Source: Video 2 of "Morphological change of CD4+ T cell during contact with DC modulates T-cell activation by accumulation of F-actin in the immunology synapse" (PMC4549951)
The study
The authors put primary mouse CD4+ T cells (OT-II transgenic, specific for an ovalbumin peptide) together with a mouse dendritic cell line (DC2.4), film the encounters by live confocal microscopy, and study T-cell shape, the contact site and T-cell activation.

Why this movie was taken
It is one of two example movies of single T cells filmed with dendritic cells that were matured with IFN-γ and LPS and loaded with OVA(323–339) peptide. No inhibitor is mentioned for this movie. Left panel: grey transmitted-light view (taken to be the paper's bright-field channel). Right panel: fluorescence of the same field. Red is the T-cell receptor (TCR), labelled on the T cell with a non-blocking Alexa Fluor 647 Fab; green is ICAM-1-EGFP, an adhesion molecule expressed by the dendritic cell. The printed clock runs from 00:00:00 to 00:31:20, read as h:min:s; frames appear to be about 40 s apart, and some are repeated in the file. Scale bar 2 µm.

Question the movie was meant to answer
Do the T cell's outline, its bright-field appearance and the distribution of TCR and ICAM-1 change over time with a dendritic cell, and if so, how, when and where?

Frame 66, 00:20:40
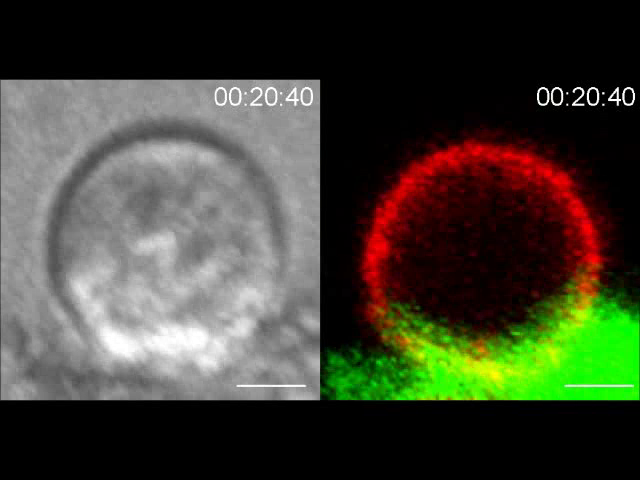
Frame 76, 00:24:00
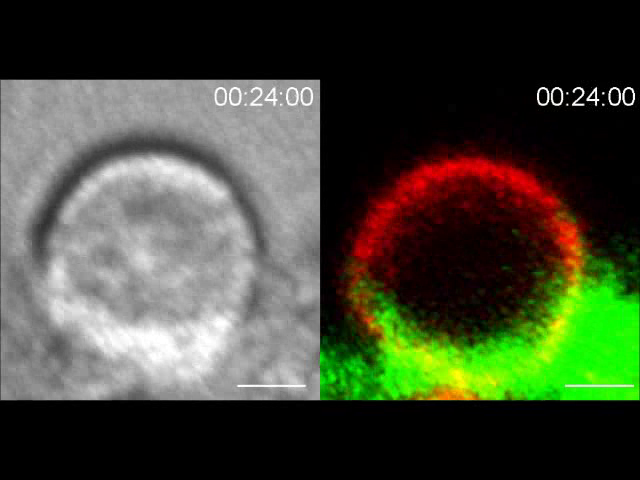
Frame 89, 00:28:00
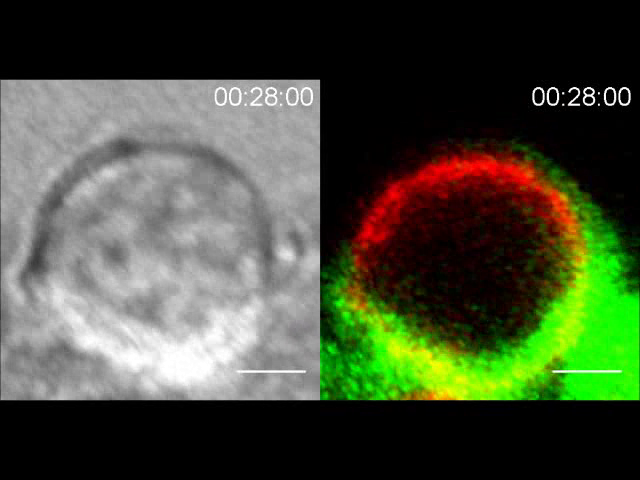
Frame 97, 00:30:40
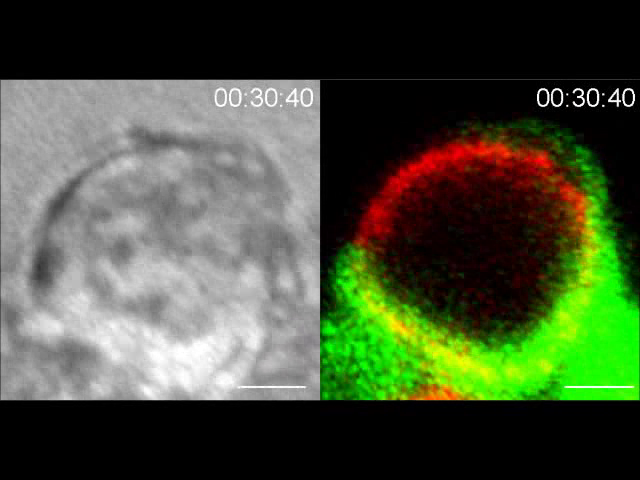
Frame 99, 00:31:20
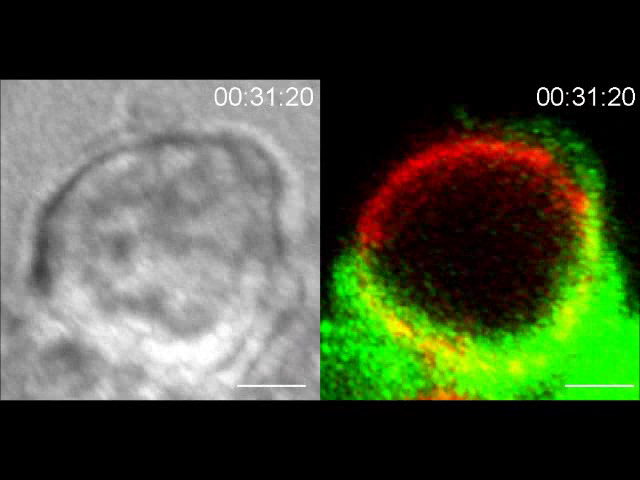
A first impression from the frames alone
The dendritic cell sends a stand-off sheet over the T cell, leaving a space between ICAM-1 and the TCR edge at its front. Seen: from 00:26:00 an ICAM-1 layer lies outside the TCR-marked edge, thickens and advances over several minutes to the free pole. At the shoulder it remains separated from the TCR, while lower on the same flank it draws in to a narrow overlapping strip by 00:30:40–00:31:20. A second contour appears there in transmitted light. Known: zipper-like adhesive wrapping keeps the front in contact with its target, whereas a ruffle or macropinocytic-type cup can advance without contact and close down later. Inference: the front may be an actin-driven sheet that folds over first and adheres afterwards, so the dendritic cell, not T-cell spreading, would be enlarging the contact. The purpose could be a larger or sealed signalling space, or the start of engulfment. A moving focal plane could exaggerate the advance.

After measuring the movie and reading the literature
Dendritic cell lip creeps over a T cell
In one filmed cell pair a thick layer of dendritic-cell membrane climbs one side of a T cell to its far pole in about five minutes, while the claimed empty space between the two cells at the front is not shown, although a small or blurred one cannot be ruled out.

The decisive tests cannot be run: this is one cell pair in one plane, without z-stack, actin label or fluid dye. One of my own tests also came out badly. The slab fit that placed the layer's inner edge on the T cell gave the same answer on an open ring in Video 1, because a membrane stays attached there. It cannot prove contact.

What is seen is clear. From about 25 minutes an ICAM-1 layer, carrying the dendritic cell's label and almost no TCR, climbs the right flank. Its edge moves from about 40 to 99-106 deg within five minutes and stalls; the left front moves about 10 deg and stops. The layer thickens to about 1 um at the shoulder, and at 20 deg it thins from 1.24 to 0.68 um. The free pole has almost no green, so bleed-through is not the cause. A second transmitted-light contour appears alongside.

The claimed space is not confirmed. Where Video 1 has an open ring, green falls to 0.00-0.19 of the outer peak; here it stays at 0.31-0.78 in 18 of 18 profiles at 40-85 deg. At the faint tip, one of 7 images reaches 0.19. A small weak-centred loop in Video 1 also reads as filled (0.68-0.99), so a small or blurred space would be missed. Several measurements favour some lifting: the fitted inner edge is 0.26-0.63 um out at 40-60 deg in 3 of 9 images, and the innermost green peak is 0.26-0.32 um out in 6 of 6 images from frame 89.

The best reading, at about 50%, is a lip 0.5-1 um thick lying at or near the T cell. Two faces are resolved in only 1 of 8 images. 'Fold first, adhere later' is less likely: the two earliest shoulder images overlap the TCR edge and offsets follow, though an offset low on the flank does close. A tilted collar drifting into focus remains a serious rival, since rim contrast and green both change; the stable radius and one-sided movement argue against it.

The source paper mentions only T-cell pseudopodia in this video, and none of its Figs 1-7 or S1-S6 shows the lip. The nearest opened work, PMC5404712, reports a WASp-dependent dendritic-cell 'pocket' in fixed cells. What is left as new is the live, one-sided advance, in one event. Drive, purpose, adhesion and engulfment are untested.

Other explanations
1) Focal change or T-cell sinking brings an existing tilted collar into the plane (about 27%). For: single plane; transmitted-light rim contrast -82 to -39 and mean green 69 to 90 over frames 82-99. Against: T-cell radius 3.23-3.38 um; right front moves about 60 deg from frame 78 while the left moves about 10 and stops. It cannot be excluded without a z-stack.
2) Stand-off sheet that folds over first and adheres later, as proposed (about 18%). For: offsets at 40-60 deg in 3 of 9 images; innermost peak outward in 6 of 6 late images; at 5-30 deg an offset of 0.26 um in frames 91 and 93 (intervals 0.05-0.34 and 0.21-0.30), gone by 97-99 (0.03, -0.09). Against: no empty space by the control that detects one; the first shoulder signal overlaps the TCR edge and the offset comes later, in 2 of 2 earliest images.
3) T-cell pseudopod (<5%): the layer carries the dendritic-cell label and almost no TCR.
4) Misregistration or bleed-through as main cause (<3%): offset varies with time and angle; free pole almost without green.
5) Start of engulfment or macropinocytosis: untested; the front stalled and the left side did not close.

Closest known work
PMC5404712 (opened), nearest: OT-II T cells with OVA-presenting mouse BMDCs, block-face SEM and ICAM-1-GFP. Same: the dendritic cell rearranges its cytoskeleton so the T cell settles in a 'pocket', and DC WASp is needed for an extensive contact. Differs: fixed cells, very close apposition across the synapse, T-cell spreading also reported. Left as new: a live, one-sided advance of a thick ICAM-1 layer to the free pole in one pair.
PMC13220446 (word-searched): no passage on DC sheets around T cells found.
PMC2515344 (word-searched): surface-connected invaginations holding HIV; not a sheet over the T cell.
PMC7417170 and PMC10212538 (openings only): DC cortical stiffness; ruffles and macropinocytic cups in general.
Earlier reports of DC membrane around T cells are recalled but were not found by search; leads only.

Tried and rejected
Slab-fit inner edge as proof of contact: rejected after it missed the open ring in Video 1; kept only as description. Leading-edge detector without a continuity rule returned 179 deg; replaced. Peak-to-peak distance (0.3-0.8 um) can mistake the outer face of a thick layer for a gap. Two-peak profile as proof of two membranes: 1 of 8 images. Fits at 5-30 deg are blur-limited in frames 82, 87 and 89 (inner edge -0.40 to 0.00 um over 82-89) and are weak evidence; frame 95's interval there includes zero. Bleed-through and repeated frames do not create the layer, and the shoulder is not saturated (mean maxima at 40-85 deg 13-92 of 255). Searches on DC sheets, engulfment, Rac, ICAM-1 cups and electron microscopy found nothing closer than PMC5404712.

